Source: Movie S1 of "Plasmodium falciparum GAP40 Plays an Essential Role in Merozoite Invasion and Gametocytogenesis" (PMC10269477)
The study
The authors tagged GAP40 in cultured blood-stage malaria parasites (line PfGAP40cKD: 3×Ty tag plus glmS ribozyme). Adding glucosamine (GlcN) lowers GAP40. They test what GAP40 does in parasite growth, in egress from and entry into human red blood cells, and in gametocyte development.

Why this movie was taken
It is the mock-treated control (RPMI 1640, no GlcN, so GAP40 is not knocked down), for comparison with a GlcN-treated movie. Tightly synchronized mature schizonts (about 42 h post-invasion) were Percoll-purified, settled on a dish and filmed live at 37°C on a confocal microscope. Single greyscale transmitted-light-type view with many red cells. The methods mention Hoechst 33342 (nuclei, blue) for mock-treated cultures, but this movie's legend does not, and no blue is evident in the first and last frames. Printed clock: about 43 s to 2 min 48 s, 286 frames, averaging about 0.44 s apart. Scale bar 5 µm.

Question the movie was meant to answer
With GAP40 present, how do mature parasites and merozoites behave, how do they interact with nearby red cells, and do those red cells change?

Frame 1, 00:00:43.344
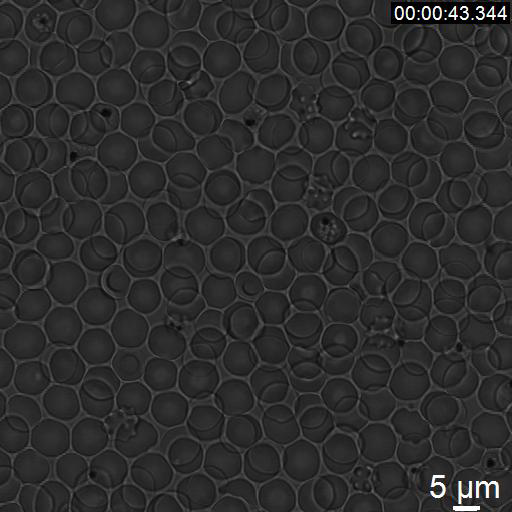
Plasmodium falciparum is at the handover between host cells here: a mature schizont, packed with merozoites, must rupture its vacuole and red cell, and each merozoite then has minutes to enter a new one. In other work, merozoites attach, deform the target membrane, reorient apically, form a tight junction and drive inward with an actin-myosin motor, the glideosome, anchored in the inner membrane complex. GAP40 is a membrane-spanning part of that complex. Without GlcN its level is not knocked down, so this culture sets the baseline for egress, contact and entry.

Most cells are smooth, apparently uninfected erythrocytes crowded into a layer, giving any released merozoite targets within a micrometre or so. One parasite near the centre is still compact: granules, probably merozoites, cluster beside a dark spot of haemozoin, the crystallised haem left from haemoglobin digestion. A rounded outline surrounds them, but they fill only part of it, so it may be the host cell or an uninfected cell above or below.

Elsewhere, several red cells, including the one just above the schizont, already have scalloped rims and spotted faces, which fits crenation (echinocytosis) better than loose merozoites. Earlier parasite contact could have caused it, but so could handling. Free dark specks are probably haemozoin from earlier egress. A single frame cannot show whether any merozoite is attached or entering.

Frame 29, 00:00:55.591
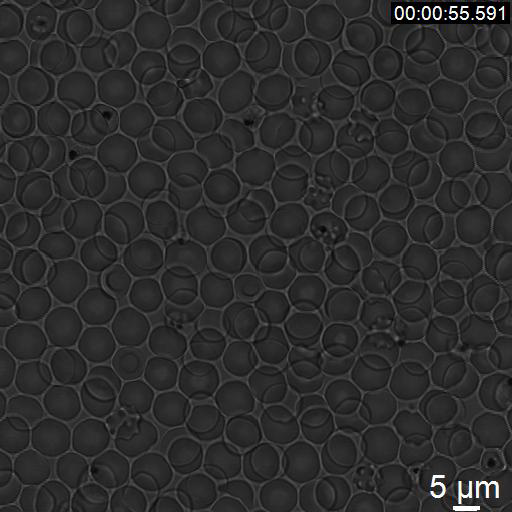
The schizont near the centre is now probably in egress, shifting abruptly from a packed cluster to loosened merozoites. Until about 51.7 s the merozoites stayed packed beneath their haemozoin. The pigment then shifted up to the upper rim by about 52.5 s, a bright spot showed just beyond that rim at 53.0 s, and by 53.4-53.8 s the pigment had jumped about 3 µm to the lower half. Now the granules are more spread out, and some lie at or just beyond the lower rim, beside neighbouring red cells. Such a change within about 2 s after a quiet spell fits sudden loss of confinement better than merozoites crawling out. In other work, PKG signalling and the proteases SUB1 and SERA6 prepare this step: the vacuole bursts abruptly, then the red-cell membrane becomes leaky, opens, curls and buckles (PMC11731718).

The rounded outline around the parasites does not curl or shrink; it encloses about 31 µm² before and after. So either only the vacuole has burst, or this outline is an uninfected red cell above or below the schizont. No tear is resolved.

The crenated cells stay as they were, and no adjacent red cell shows clear, lasting deformation or entry.

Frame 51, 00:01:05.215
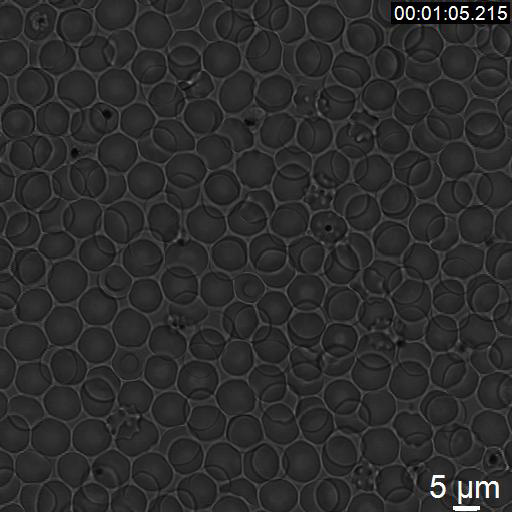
The centrally placed schizont has moved from rupture into dispersal, and its merozoites are already reaching neighbouring red cells. Granules, probably merozoites, show at the upper edge of the lower-left red cell by about 0:59, over the red cell to the upper right near 1:00, and at the edge of the cell to the lower right by about 1:01. By 1:05 several are lined up along the lower and right rim of the central outline, where the cells meet. Spread in several directions over about 10 s is what loss of all enclosing membranes would allow; it could be passive drift, gliding or both.

The haemozoin draws into one compact, nearly central spot by about 58.7 s and stays there, with some granules around it. The rounded outline still has the same size and smoothness as before rupture. A burst host membrane would not be expected to keep that shape, so the outline is more likely an uninfected erythrocyte lying with the residual body and merozoites, although a retained host membrane is not yet excluded.

The crenated cells keep their places and scalloped rims. Red cells beside the central group shift and overlap differently, but so do distant ones, so parasite-driven deformation is not established, and no entry is visible.

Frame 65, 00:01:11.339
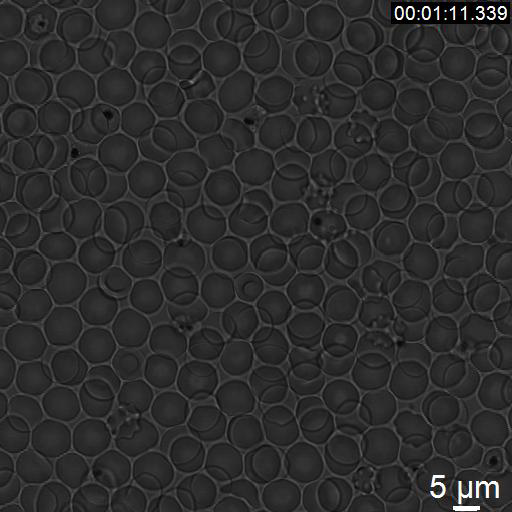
The released merozoites are gathering where red cells meet, and one of those cells may be starting to respond. More granules, probably merozoites, now line the lower and right rim of the central outline. From about 1:09 a crescent brightens inside the overlap between the two red cells below and to the lower right, next to these merozoites. In other work, contacting merozoites deform red cells for up to several seconds before entry (PMC4344246), so this is a candidate deformation. Shifting overlap of the two cells could look the same.

The pigment stays near the middle until about 1:07.4, then moves roughly 2 µm toward the upper-left rim over about 3 s. Haemozoin has no motor, so its residual body is probably being carried by fluid or nudged by merozoites. The rounded outline persists, unchanged in size, and the pigment still lies within it, so this movement does not decide between a retained host membrane and an uninfected cell beneath.

The crenated red cell above, and others further up, shift their surface spots but remain in place. No merozoite can be followed inside a red cell.

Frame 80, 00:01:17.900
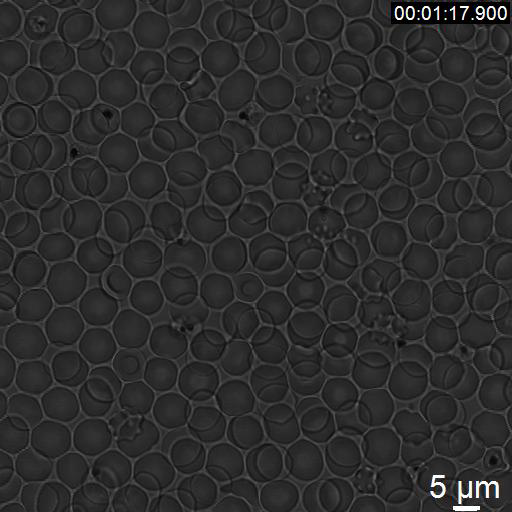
The merozoites are now on several neighbouring red cells, and a cell pair beside them shows the first probable contact-linked deformation. The crescent in the overlap below and to the lower right of the centre is brightest at about 1:12.7-1:13.5, with granules lodged against the edge of the pair, then fades by about 1:16. A brief bending that recovers within seconds fits the merozoite-induced deformation of other work, which weakens when the parasite's actin is blocked and so partly reflects its motor (PMC4344246). Overlapping cells elsewhere shift too, so the cause is probable, not proven.

Granules, probably merozoites, lie over the lower-right red cell from about 1:14, over the upper part of the lower-left one from about 1:15.7, and one shows over a red cell some 11 µm away. Others remain over the central outline.

The haemozoin travels another 2 µm, lies on or across the upper-left rim at about 1:13, and swings back toward the upper middle after 1:16.6. Crossing an intact-looking rim and returning fits a residual body lying loose over an uninfected cell, rather than one held inside a host membrane.

The crenated cells remain in place, and no entry can be followed.

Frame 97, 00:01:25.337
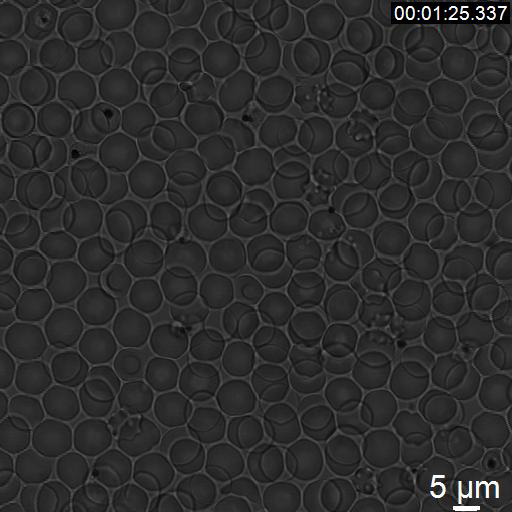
Merozoites are now engaging the red cells below the centre, and one of these deforms briefly at the place they touch. The upper edge of the red cell directly below becomes notched at about 1:19.7, then flattened under a bright line until about 1:23, with two granules, probably merozoites, beside it on the lower-right cell. Bright beads, probably further merozoites, also fill the gap between this cell and the lower-left one from about 1:18 to 1:22. By 1:22-1:24 granules lie over the faces of both. This is the movie's best match so far to the short pre-entry deformation known from other work, although overlap and focus could contribute.

The residual body is not held by the central outline. Its haemozoin lies just beyond the upper rim, blurred, at 1:18.3-1:20.1, returns over the outline until about 1:23.6, and then sits at the upper rim. An unbroken host membrane would not allow this passage both ways, so the smooth outline is most likely an ordinary uninfected erythrocyte.

Fewer granules remain in focus over that cell, mostly toward its lower right. Focus drift could hide some, so their loss does not show entry.

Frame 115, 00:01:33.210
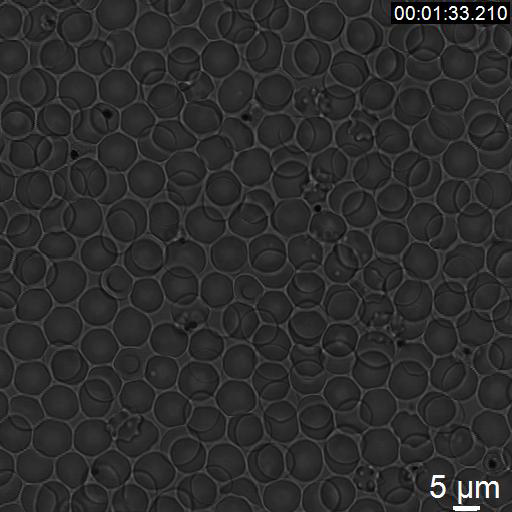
Egress of the central schizont now looks complete: its residual body has left the rounded outline, and its merozoites are spread over several neighbouring red cells. The haemozoin stays by the upper rim until about 1:28, then slides sideways with increasing speed, covering about 2.5 µm in all, and now lies in the gap beside the crenated red cell above. Nothing holds it to the outline, which fits an uninfected cell underneath.

Two or three granules, probably merozoites, remain over the red cell to the lower left until about 1:30, shifting between frames. One lies over the next cell below, first near its left edge and by about 1:32 near its lower edge, some 8-9 µm from the original centre. Two over the lower-right cell move toward its border. Movement over seconds at this range could be drift followed by sticking, or gliding. The granules left over the central outline have blurred, which may be a focus change.

The cells that bent earlier are smooth again, and none of the contacted red cells shows a lasting indentation. In other work, strong deformation often precedes entry, but here no entry can be followed.

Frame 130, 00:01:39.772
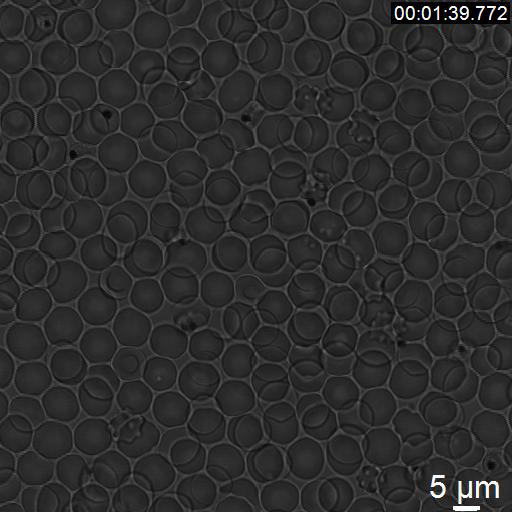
The schizont in the middle of the field has finished emptying, and its merozoites are now in contact with the red cells around them, the step that precedes any invasion. Its haemozoin-bearing residual body moves about 2 µm further, most of it by about 1:36.7, then stops against the crenated red cell above. Passive drift ending in adhesion or trapping is the likeliest reading.

One granule, probably a merozoite, stays at the rim of the red cell to the lower right from about 1:34, shifting only a micrometre or so. That suggests attachment. The next red cell down has a sharper, more angular fold close to it by the end, a candidate contact-induced deformation, but that cell was already folded and overlapped. The granule over a cell nearby fades after about 1:36.7. Entry, detachment or leaving focus could each explain this, and no inward movement is seen.

Granules over the central erythrocyte are distinct again, so their earlier blurring was probably focus, not loss. The crenated cells elsewhere stay put.

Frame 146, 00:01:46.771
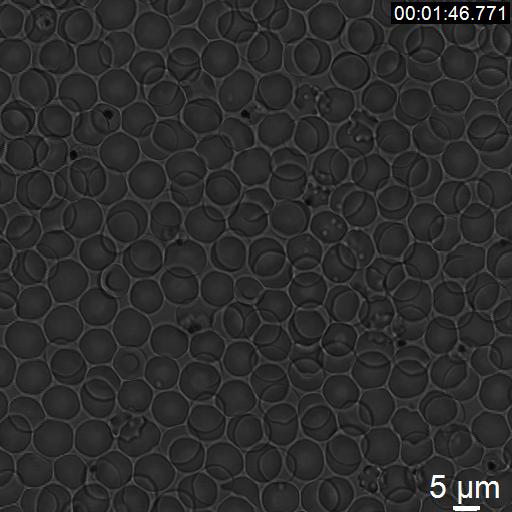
The freshly released merozoites are probably in an attachment phase: they stay on the red cells they reached rather than spreading further, and none can be followed inward. Three or four distinct granules, probably merozoites, now sit over the central erythrocyte, shifting by about a micrometre and changing in sharpness. The one near the rim of the red cell to the lower right has held its place for over 10 s, which strengthens the case for adhesion. A granule is also distinct again, on and off, over the red cell to the lower left, so such fading is more likely a focus change or bobbing than entry.

The angular fold I suggested as contact-induced has not deepened, which weakens that reading. A distant red cell also loses a bright fold, with no merozoite visible on it, so relaxation or shifting overlap can occur without parasite contact. The residual body wavers beside the crenated cell above, with little net movement, consistent with loose trapping there.

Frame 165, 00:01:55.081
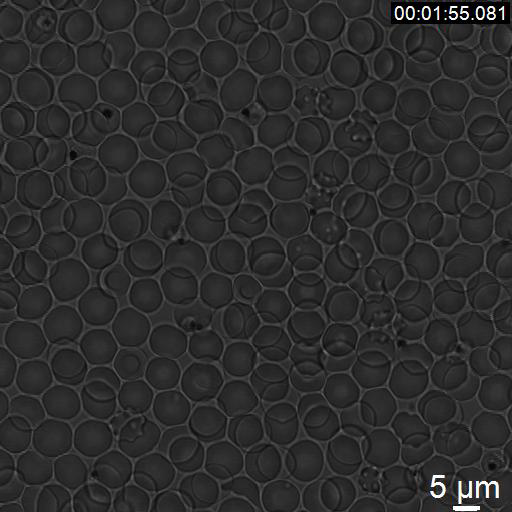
The merozoites from the central schizont are probably still in the contact phase, now about a minute after the apparent rupture. The granule near the rim of the lower-right red cell has held its place for roughly 20 s. The one over the lower-left red cell also reappears in nearly the same spot after fading. Such persistence supports adhesion, since freely diffusing bodies of this size should wander, but it does not show a tight junction or motor force.

The residual body was not firmly stuck: its haemozoin creeps about 2 µm over 8 s along the edge of the crenated red cell above, back toward the central erythrocyte. Slow drift, loose tethering or shifting neighbours could explain this.

The red cell to the upper right of the central erythrocyte gains a brighter crescent from about 1:50 to 1:54, a possible contact-induced deformation, but it overlaps another cell and both shift. The granules over the central erythrocyte blur and sharpen again, and none can be followed inward.

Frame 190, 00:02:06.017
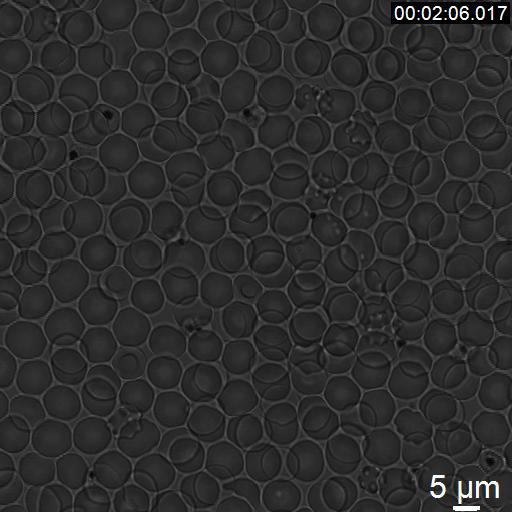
The released merozoites are probably still in contact with red cells without visible entry, now more than 70 s after the apparent rupture. The one near the rim of the red cell to the lower right has stayed within about a micrometre for roughly 30 s, strengthening the case for adhesion, though a stalled contact would look the same. Merozoites over the central erythrocyte regroup from a loose trio at about 1:58–2:02, blur near 2:04, then reappear nearer its right side. That reappearance favours bobbing or focus change over internalisation.

From about 1:58, small granules, probably merozoites, also show in the overlap of the red cells to the upper right, and one lies over the upper-right cell at 2:06. They probably spread from the central schizont, since the scalloped neighbour is a crenated red cell rather than a merozoite source; no path is resolved.

The residual body wavers by about a micrometre with little net movement, consistent with trapping between cells. The folded red cell further down keeps changing its crease without a lasting, merozoite-centred indentation, so contact-induced deformation remains unproven.

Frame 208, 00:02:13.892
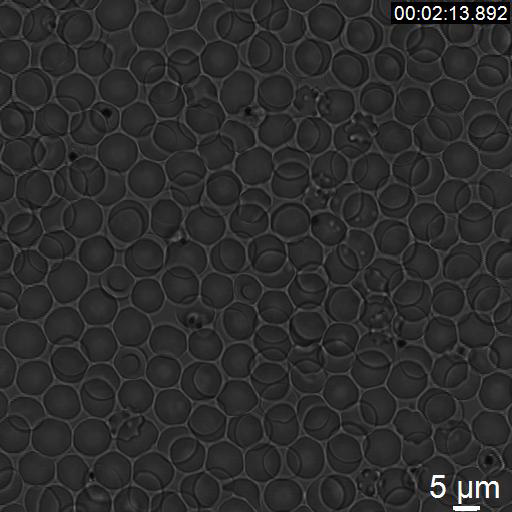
The released merozoites are probably still held on red-cell surfaces about 80 s after the apparent rupture, with no visible progress to entry. Over the central erythrocyte, three or four granules, probably merozoites, show at 2:09-2:13, and two stay distinct at 2:13.9, shifting by about a micrometre. The one over the red cell to the lower right is still present after about 40 s, so adhesion remains likely, but motor-driven entry is not shown. Over the lower-left cell, fine granules lie near its upper side at about 2:08-2:12 and another shows near its lower right at 2:11, then they fade, as they have before, so this is more likely bobbing or focus than invasion. That cell keeps its size, about 34 µm².

The residual body wavers, then by 2:13.9 lies over the upper-left rim of the central erythrocyte and looks blurred, so it is loosely trapped rather than fixed.

The crenated red cells further away keep their scalloped borders and shift in place; they show what a lasting echinocyte looks like here, though their cause is unknown. The crease in the folded cell comes and goes without a merozoite at its centre, which favours shifting overlap over parasite-driven indentation.

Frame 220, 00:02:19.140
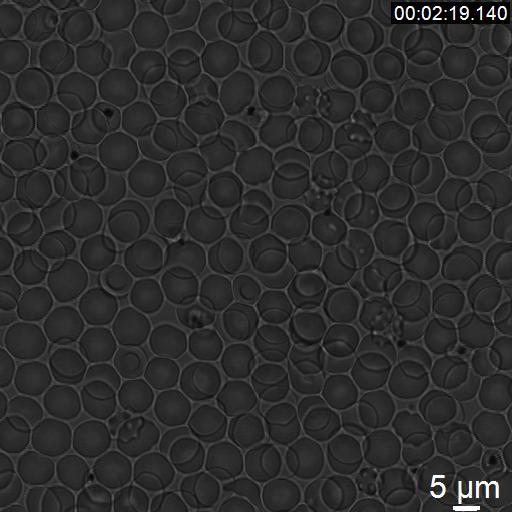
The red cell to the lower left begins to change shape, the first lasting host-cell response to the released merozoites, about 85 s after the apparent rupture. Until about 2:15 it covers about 34 µm²; from about 2:16 its upper side draws down and becomes lumpy where small granules lie, and by 2:19 it covers about 31 µm², while the central erythrocyte keeps its size. Early shrinkage at a contacted edge could be the start of echinocytosis or a local deformation; tilt could add to it. Merozoites were over this cell about a minute before, and in other work contact, entry and the onset of echinocytosis together take about 50-60 s (PMC4344246).

Over the central erythrocyte, the two granules, probably merozoites, blur out near 2:15–2:16.5, return as a pair by about 2:17.4, then appear as one elongated bright body. Their return argues against internalisation, and apical reorientation cannot be claimed at this resolution.

The haemozoin slides 2-3 µm along the upper rim of the central erythrocyte, from upper left to top. Such a path fits passive drift guided by the crowded cell borders. The merozoite on the lower-right red cell stays put after about 45 s, consistent with adhesion. No inward passage is seen.

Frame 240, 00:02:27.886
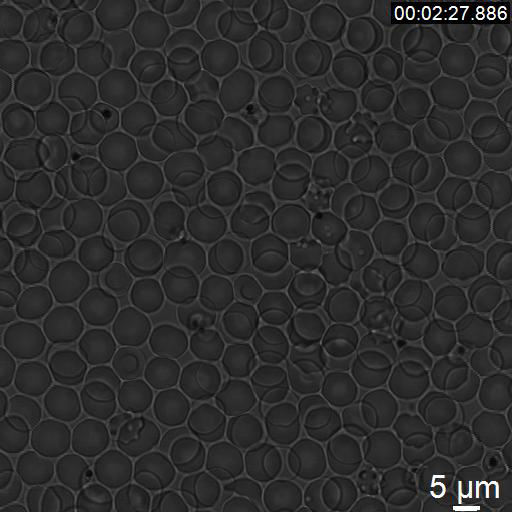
The red cell to the lower left keeps shrinking and merozoites line its altered edge, about 95 s after the apparent rupture. It now covers about 28 µm², down from 31 µm² at 2:19, mostly because its upper side has become flat and notched. By 2:24-2:25 a row of granules, probably two or three merozoites, lies along that edge, and they are distinct at 2:27.9. Progressive loss of area favours a real host-cell change over granules coming into focus on an unchanged rim. The next cell below also starts to lose its round outline from about 2:26, its border becoming slightly angular. No merozoite moves inward.

Over the central erythrocyte, the elongated body shrinks to a single bright spot by 2:20-2:22, with fainter ones beside it, dims, then shows as a close pair again, which fits merozoites overlapping or bobbing better than entry. That cell keeps its size and smooth rim. The merozoite on the lower-right red cell holds its place after about 55 s, still consistent with adhesion.

The residual body slides back 1-2 µm to the left by about 2:23, then stays over the rim. This reversal supports loose trapping and passive drift.

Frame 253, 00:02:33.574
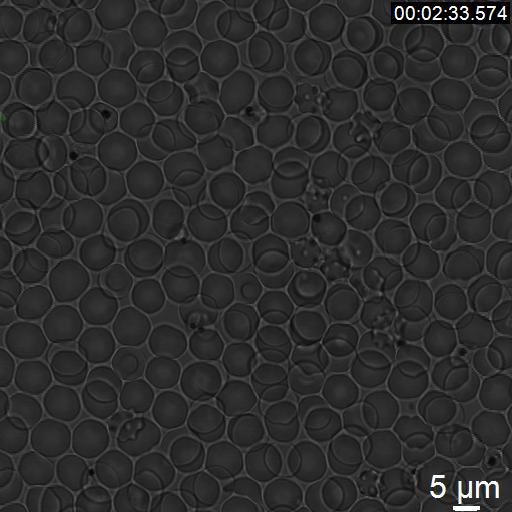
Two red cells beside the merozoites are now crenating, a strong host-cell response about 100 s after the apparent rupture. The lower-left cell's notched upper rim becomes scalloped around more of its border from about 2:31, and its area falls to about 25 µm². The next cell below develops bumps from about 2:28.8 and is lobed and knobbly by 2:33.6, drawing in from about 31 µm². Smooth outlines breaking into many bumps within seconds, with loss of area, fit echinocytosis better than shifting overlap. In other work this follows rhoptry discharge and usually invasion (PMC4344246), but attached merozoites can also trigger it when entry is blocked (PMC8184214). It therefore suggests productive contact, not proven motor-driven invasion. Both cells were touched or briefly deformed near 1:16-1:24, and 65-75 s is close to the delay known for successful invasions.

Some bumps may still be merozoites, and an elongated bright spot over the lower-left cell's middle could be a parasite or a spicule.

The central erythrocyte loses its last distinct granule by 2:33.6 but stays smooth and the same size; entry, detachment or defocus are all possible. The merozoite on the lower-right cell persists, though that cell's border with its crenated neighbour blurs.

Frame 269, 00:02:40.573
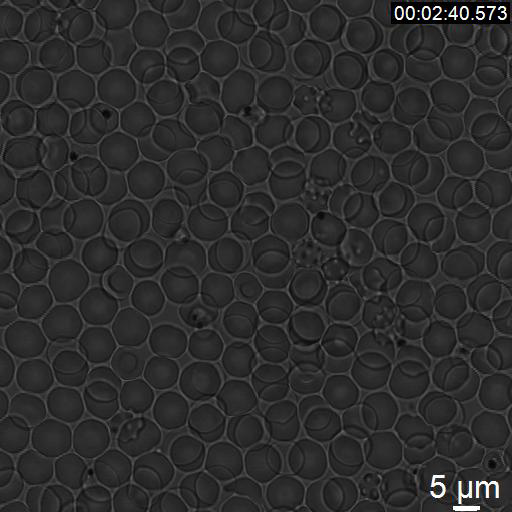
The two red cells below the central erythrocyte go on to full echinocytosis. By 2:37-2:38 the lower-left cell is scalloped around most of its border, and by 2:40.6 regularly spaced spots cover its face, as expected for spicules seen end-on rather than a few adhering merozoites; its area is down to about 21 µm², from 34 µm² before the response. The cell below contracts from a lobed outline into a small, dark-rimmed, knobbed body about 4 µm across, probably becoming more spherical as its spicules tighten. In other work, echinocytosis is a period of dehydration and shrinkage set off by rhoptry discharge (PMC8184214), but neither is measured here. The two cells now resemble the red cells that were already scalloped at the start.

Granules, probably merozoites, are in focus again over the lower-left part of the central erythrocyte from about 2:35, so their earlier disappearance was not entry. That cell stays smooth and keeps its size, so the response is local rather than a general change in the medium. The red cell to the lower right keeps its granule, now over its middle, and a fold along its near side, without crenating. The residual body only drifts back and forth. No merozoite is seen entering.

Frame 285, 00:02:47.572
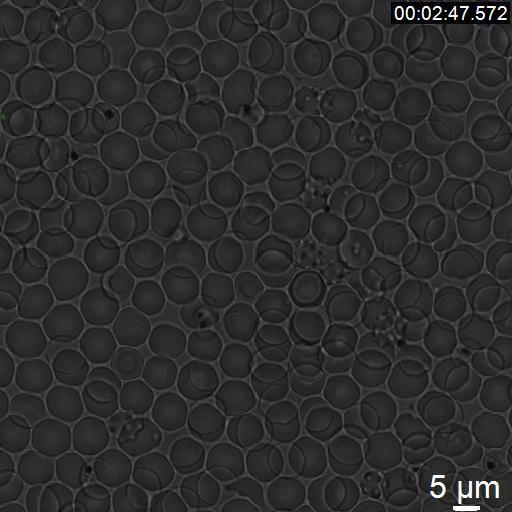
The two red cells below the central erythrocyte stay crenated, so their echinocytosis is a sustained response lasting more than 10 s, with no recovery so far. The lower-left cell keeps its spotted, spiculate face and stays small, roughly 19-23 µm² against 34 µm² when smooth, so real shrinkage or rounding has accompanied crenation. Its neighbour loses its dark rim by about 2:42.8 and becomes a paler, broader patch of bumps, so its own tight contraction was probably partly tilt or focus. In other work, echinocytes take 5-10 minutes to recover (PMC4344246), longer than this record.

The lower-right red cell's near-side fold weakens and its outline rounds up. Its granule, probably a merozoite, stays over the middle, and a fainter second spot appears beside it by about 2:47. An internalised parasite could look like this, but so could merozoites resting on the surface; no inward passage was seen. A granule remains over the lower part of the central erythrocyte until about 2:47. The residual body drifts toward the gap above that cell.

With GAP40 present, therefore, the movie supports merozoite release, prolonged contact and local host-cell crenation, while entry remains unproven.

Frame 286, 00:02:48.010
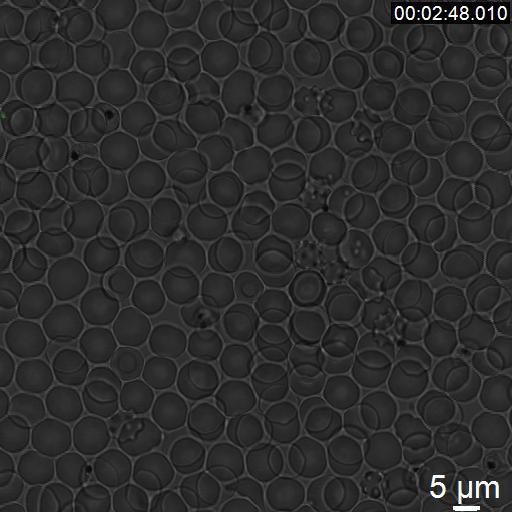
The system does not change visibly in this last 0.44 s, so the movie ends with the parasites and red cells in the state already described. The two red cells below the central erythrocyte remain crenated, while the central cell stays smooth, and the haemozoin of the residual body sits in the gap above it.

The lower-right red cell stays rounded, and the second spot over its middle is now as distinct as the first, so there may be two merozoites, or one parasite whose contrast varies with focus. Neither reading shows whether anything is inside the cell.

With GAP40 not knocked down, merozoites dispersed, stayed in contact with neighbouring red cells and probably triggered echinocytosis in two of them. The missing link is inward passage: no merozoite was followed through a membrane, so this record alone does not show completed invasion or what GAP40 contributes to it.

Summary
Malaria merozoites must leave one red cell and enter another within minutes, driven by a motor that GAP40 helps anchor. With GAP40 not knocked down, the central schizont held its merozoites packed around haemozoin until about 51.7 s, then burst within 2 s. The rounded outline around it kept its size (about 31 µm²) throughout, and the haemozoin-bearing residual body crossed it both ways, so it is most likely an uninfected cell. Merozoites were on several neighbours by about 1:01-1:16, and reached 8-11 µm. Red cells below them bent briefly at 1:12-1:14 and 1:19-1:23, probably through contact. Granules, probably merozoites, then stayed on red cells for tens of seconds, suggesting adhesion. The lower-left neighbour began to shrink at about 2:16, from 34 µm² to about 20 µm² by 2:44, and became scalloped by 2:31; the cell below it grew bumps from 2:28.8. Both were still crenated at 2:48. In other work, such echinocytosis follows rhoptry discharge and lasts 5-10 minutes (PMC4344246). The central red cell stayed smooth, so the response was local.

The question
The movie answers the question partly. It supports egress, by the abrupt change at 51.7-53.8 s and the scatter that follows. It supports brief, probable deformation and prolonged merozoite contact, although granule identity is inferred without a nuclear signal. Red cells do change: two neighbours, smooth earlier, are crenated at 2:33.6, 2:40.6 and 2:48.0. That is the clearest result, and merozoites are its probable cause. The delay from early contact, about 60-70 s, is close to the 50-60 s expected for contact, entry and echinocytosis (PMC4344246), so invasion is plausible. It is not shown: no merozoite was followed through a membrane, and attached merozoites can crenate cells without entering (PMC8184214). In the paper's GlcN movie, one group of nucleated bodies, probably merozoites, lies among and against red cells for over three minutes without obvious new crenation there. That agrees with a role for GAP40, but one movie of each cannot establish it.

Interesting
1. Two adjacent red cells crenated nearly together, while the central cell, under merozoites for longer, did not. The two that responded were those touched or bent at 1:16-1:24. Successful rhoptry discharge, rather than contact time, may set the response. The timing is clear, the cause moderately likely. Test: calcium-dye imaging of red cells with labelled merozoites, blocking AMA1-RON2 or actin.

2. The lower-right red cell kept one granule for over a minute, then rounded up and showed two spots without crenating (2:40-2:48). This could be entry without echinocytosis, or merozoites resting on top; confidence is low. Test: surface-labelled red-cell membrane, three-dimensional imaging, and following the cell to ring stage.

3. Several red cells were crenated from the start and changed little over two minutes. Earlier invasion may explain them, but one cell in the GlcN movie is also spiculate from its start and stays so for over six minutes. Static counts of echinocytes could therefore overstate invasion; confidence is moderate. Test: count only cells seen to change, with nuclear and membrane dyes.

